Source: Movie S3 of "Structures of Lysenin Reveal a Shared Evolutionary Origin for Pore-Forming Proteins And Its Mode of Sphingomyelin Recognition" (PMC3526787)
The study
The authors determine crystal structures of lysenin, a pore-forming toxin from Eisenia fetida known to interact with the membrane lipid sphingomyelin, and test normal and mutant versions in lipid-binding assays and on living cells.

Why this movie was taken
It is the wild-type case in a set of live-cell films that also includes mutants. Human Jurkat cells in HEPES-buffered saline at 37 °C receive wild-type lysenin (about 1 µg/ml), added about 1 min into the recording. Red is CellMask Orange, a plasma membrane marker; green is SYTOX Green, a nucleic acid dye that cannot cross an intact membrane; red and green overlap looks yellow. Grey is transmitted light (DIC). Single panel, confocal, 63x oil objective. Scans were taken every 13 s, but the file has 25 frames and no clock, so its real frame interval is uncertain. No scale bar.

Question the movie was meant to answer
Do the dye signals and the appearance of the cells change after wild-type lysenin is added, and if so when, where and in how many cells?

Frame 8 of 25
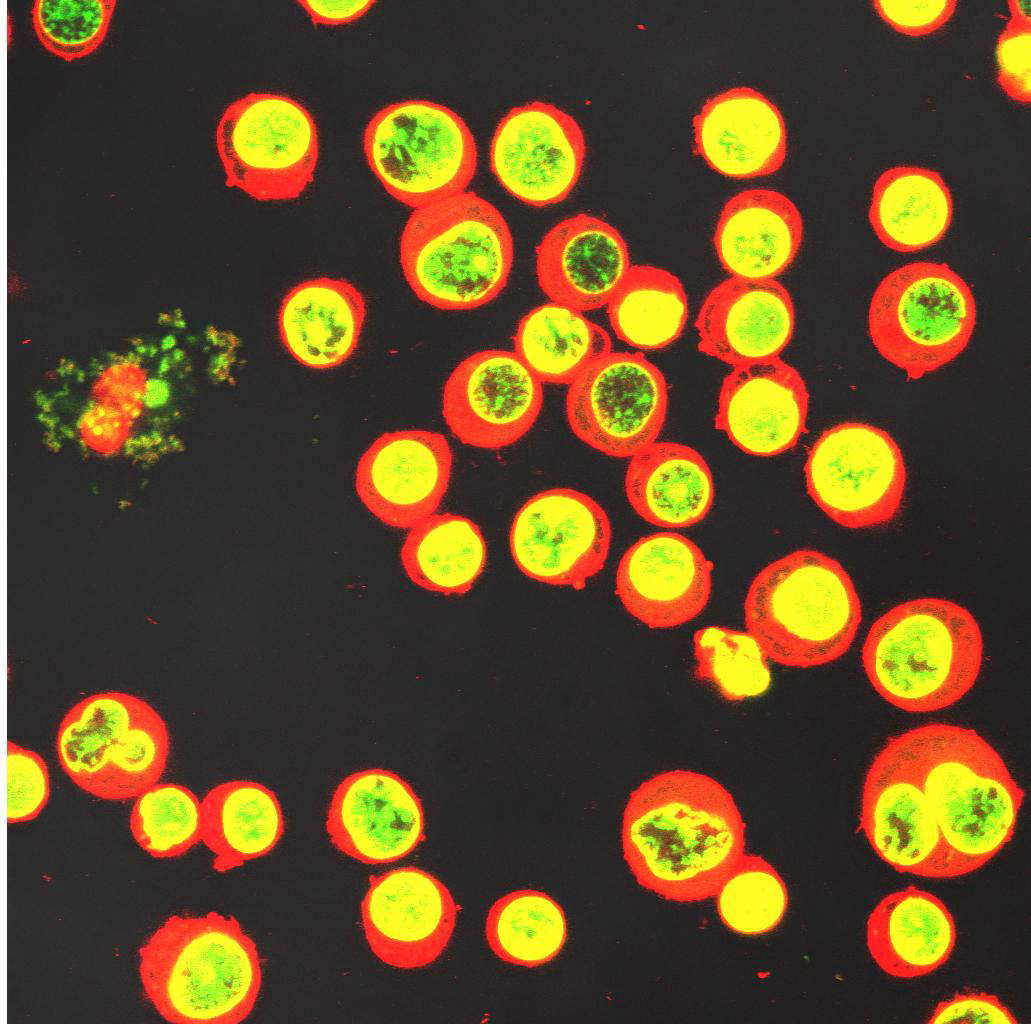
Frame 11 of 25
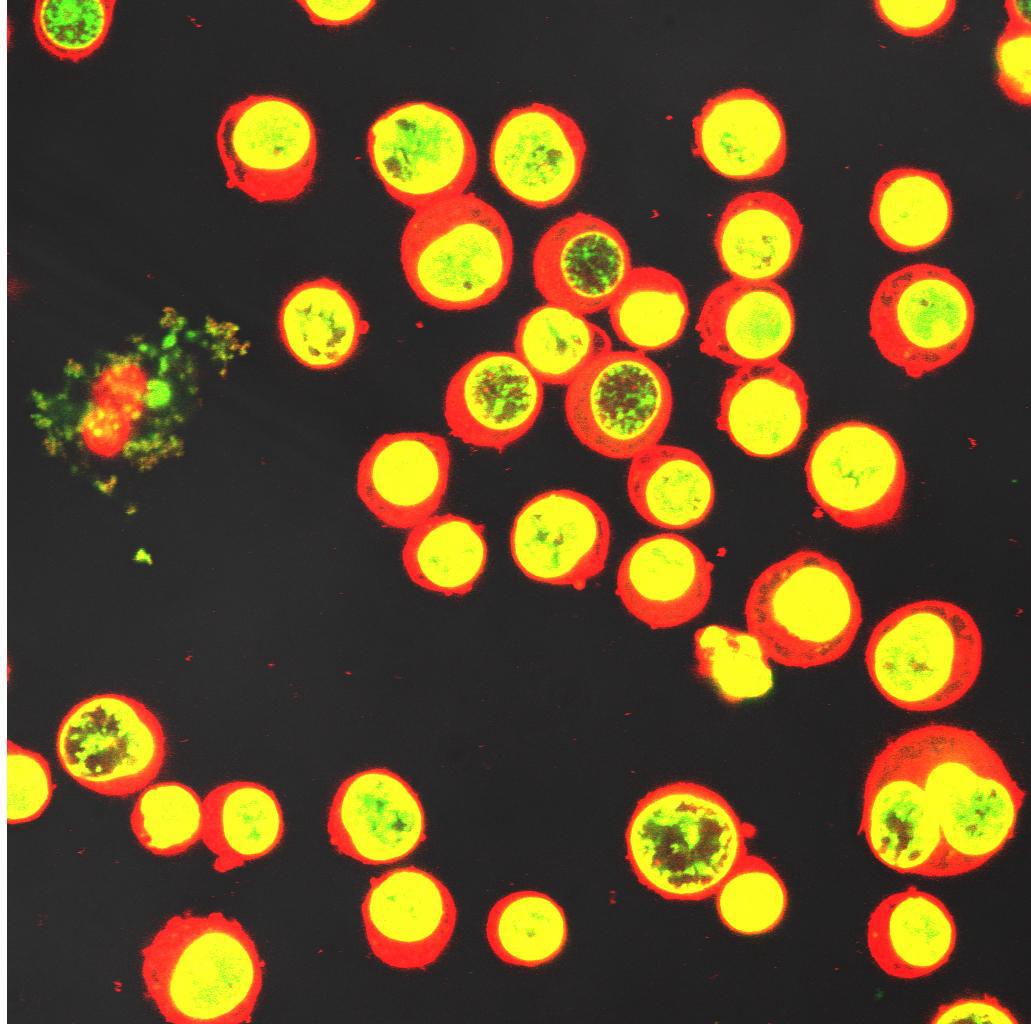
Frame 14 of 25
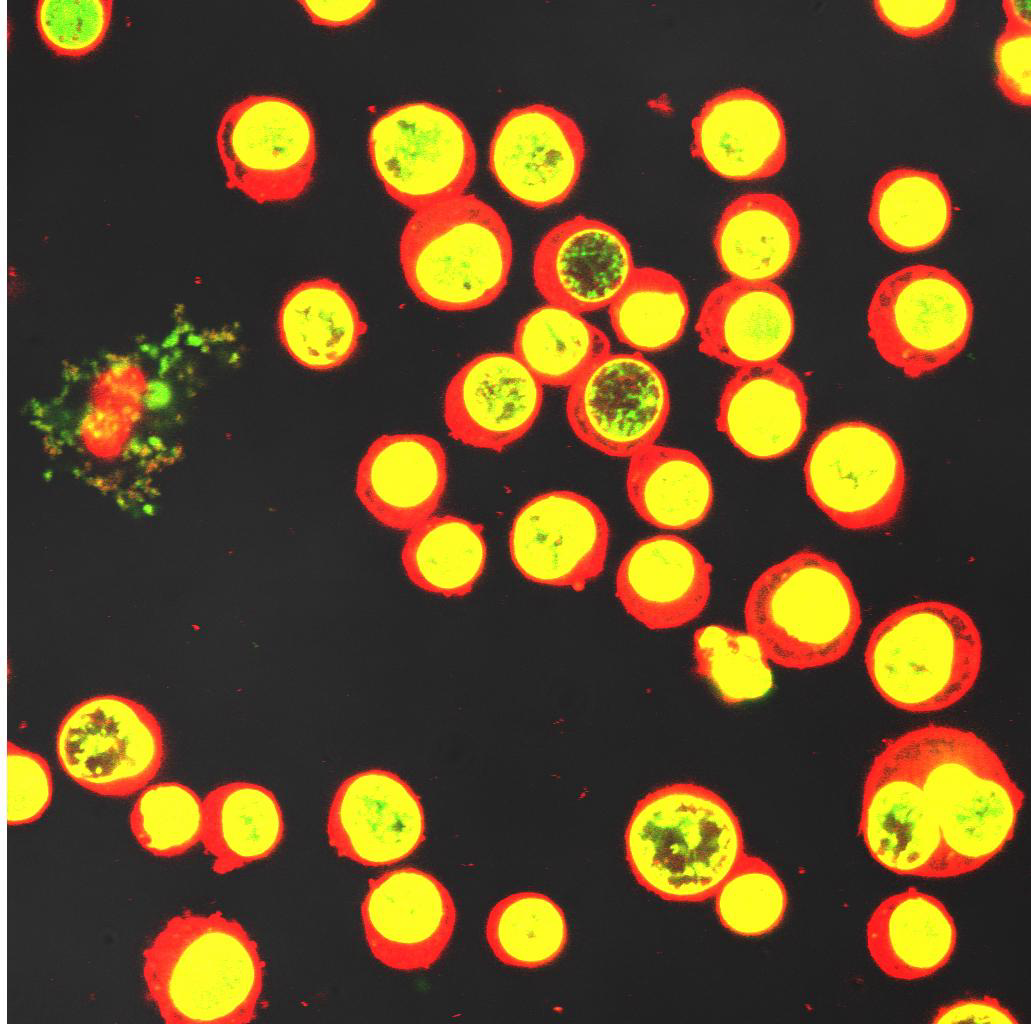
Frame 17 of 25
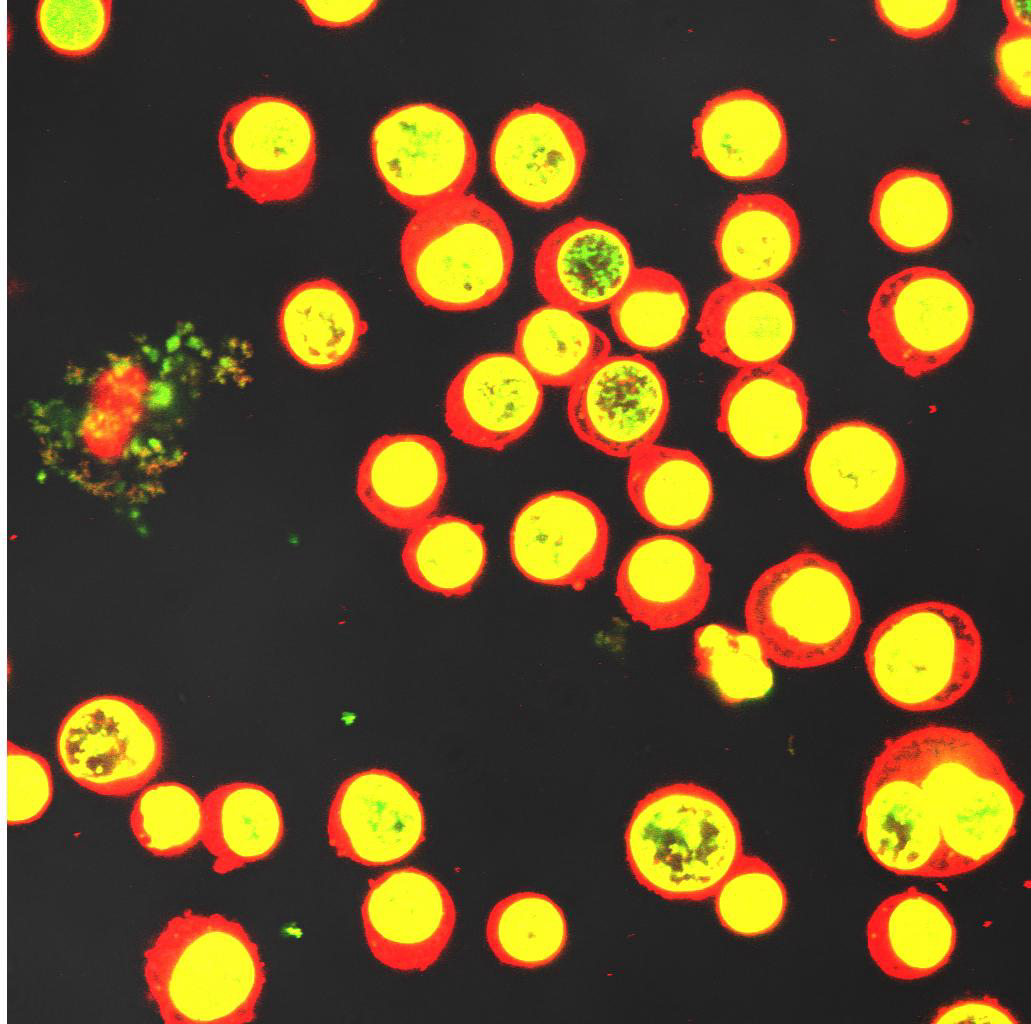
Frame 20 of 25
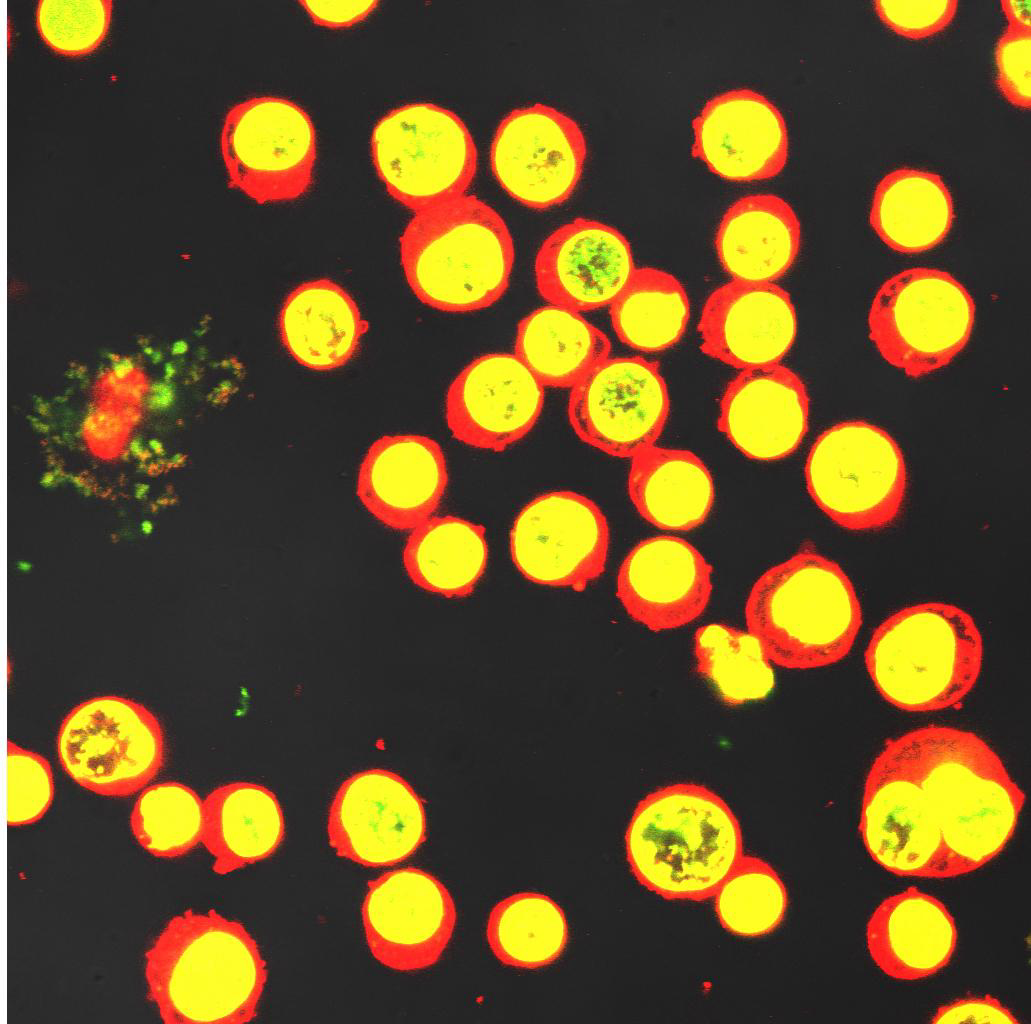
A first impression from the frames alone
Two nuclei stall with a labelled shell, swell, and only then fill with SYTOX. Seen: both nuclei have a sharp SYTOX-bright rim and a clumped, poorly labelled interior to about frame 14. Their area grows while interior signal stays flat or dips, then the interior fills stepwise from about frame 15, with the shell thickening inward. Known: SYTOX is small and binds DNA tightly, so free diffusion across a nucleus should be fast. Inference: capture of scarce dye at peripheral chromatin could make an inward front, but a pause followed by renewed filling suggests a second event. Candidates are chromatin decondensation, a late change in the nuclear envelope, or extra plasma membrane pores.

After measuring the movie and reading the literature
Slow nuclei widen suddenly before filling with dye
In three neighbouring slow-labelling cells treated with an earthworm toxin, the cell stops growing, its faint green cytoplasm dims and its nucleus abruptly widens, all at about the same time, and in two of the three the nucleus then takes up DNA dye faster than before.

What is missing comes first. No marker of protein loss or the nuclear envelope, no stack and no osmotic protection exist here, so cause is untested. The mutant movies did not reproduce the full sequence (0 of 4; two measured, two only viewed), and the automated test of cell outline against nuclear jump failed.

What is seen: lysenin lets SYTOX Green reach DNA, and most cells label too fast to resolve. Nuclei 12 and 22 show the reported rim, dim clumped interior, growth and late filling. Two corrections. Dye entry slows but does not stop: the interior mean is flat over frames 7-12 while summed nuclear signal rises. And growth ends in a jump: 14% in one frame in nucleus 12, 12% over two in 22. Summed dye changes only -3% and +2% in frame 13, so the interior dip is mainly dilution. Uptake then rises fivefold in 12 and 2.7-fold in 22.

Nucleus 20 jumps 19% at frame 9. In all three cells examined closely, outline area peaks near the jump then falls 5-11%, and cytoplasmic green haze falls 41-62%. The different timing of neighbours argues against focus drift, and the dimming rim against blooming.

How general is it? A step above 8% occurs in 18 of 32 main-movie nuclei; haze falls within a frame of it in 15 of 18 (56% by shuffling, p=0.001), but 13 of those steps lie in the early mass-labelling frames. Among five late ones it is 3 of 5. Faster uptake follows in only 2 of 5 slow nuclei; in the other three both channels slow. Cell 14 loses haze without a nuclear jump, nucleus 22 partly shrinks back, and one nucleus in a mutant movie fills without visible widening.

My reading, about even odds: pores admit dye and the cell swells; chromatin at the rim captures scarce dye; the membrane then fails further, cytoplasmic material escapes and the nucleus expands. This supports the first reader's "second event" for these cells and favours membrane failure, with decondensation or envelope change still open.

The paper reports only time to SYTOX brightness. Figure 4A shows rim-bright nuclei at 65 s without comment; the supplement's related figures are spectra and molecular dynamics. Separate dye entry, swelling and later lysis is known in pyroptosis (PMC5682879), and osmotic nuclear sizing is established. Possibly new are the abrupt widening in three cells and the second dye phase in two. A cytosolic protein reporter, unsaturated stacks and an osmotic protectant would decide it.

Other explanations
Chromatin decondensation as primary event (about 15%): explains expansion and new binding sites; does not alone explain cytoplasmic haze loss and outline decline. May be part of the same event.
Binding-limited front with constant permeability (about 12%): likely explains the rim-first phase and the slowing, and fits the 3 of 5 nuclei that do not accelerate; does not predict the area jump or the fivefold (12) and 2.7-fold (22) rise. No model was fitted.
Nuclear envelope failure (about 8%): outlines stay sharp and summed dye is nearly constant in the jump frame, but no envelope marker, so not excluded.
Focus change or rotation (about 7%): single plane, not excluded. Against: nucleus 20 jumps at frame 9, neighbours 12 and 22 at 13-14; centroids move at most about 4 px; outline falls as nucleus grows.
Edge blooming or display clipping (about 3%): rim mean falls at the jump (12, 214 to 197; 22, 228 to 213), the wrong direction for blooming; but rim clipping and unknown display mapping make summed dye only approximate.
Remainder (about 5%): none of these.

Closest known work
PMC5682879 (opened in passages), the nearest: pyroptotic macrophages admit Sytox Blue, stop moving and swell, and lose tdTomato later at lysis. Same: small-dye entry and swelling precede a separate later lysis. Differs: gasdermin pores, macrophages, a protein-loss marker; no nuclear-area jump or second dye phase in the passages I read. Left as possibly new: the abrupt nuclear widening (3 cells) and the faster second phase (2 of 5).
PMC9410708 (opened in passages): colloid osmotic control of nuclear size in fission yeast; cites that isolated nuclei respond only to macromolecules above 30 kDa. Supports the proposed cause, not a dying cell.
PMC6319770 (abstract only): DNA-binding drugs enter nuclei very slowly because of binding; fits rim-first labelling.
PMC6024578 (abstract only): pore-forming toxins and colloid-osmotic lysis; no nuclear readout in the abstract.
PMC7290483 (abstract only): lysenin for temporary permeabilisation; no such nuclear event in the abstract.

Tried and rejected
Interior saturation as cause of the plateau: rejected. Rim blooming as cause of the jump: rejected, rim dims. Repeated frames: none, no frame-to-frame difference is near zero. Complete stall of dye entry: rejected. General acceleration after the jump: rejected, 2 of 5. Outline peak against jump across cells: no correlation under either rule. Coupling in mutant movies: not significant by the within-one-frame test. Not done: measurement of other6 and other7, a fitted dye-front model, numerical matching of the 65 s panel to a frame.

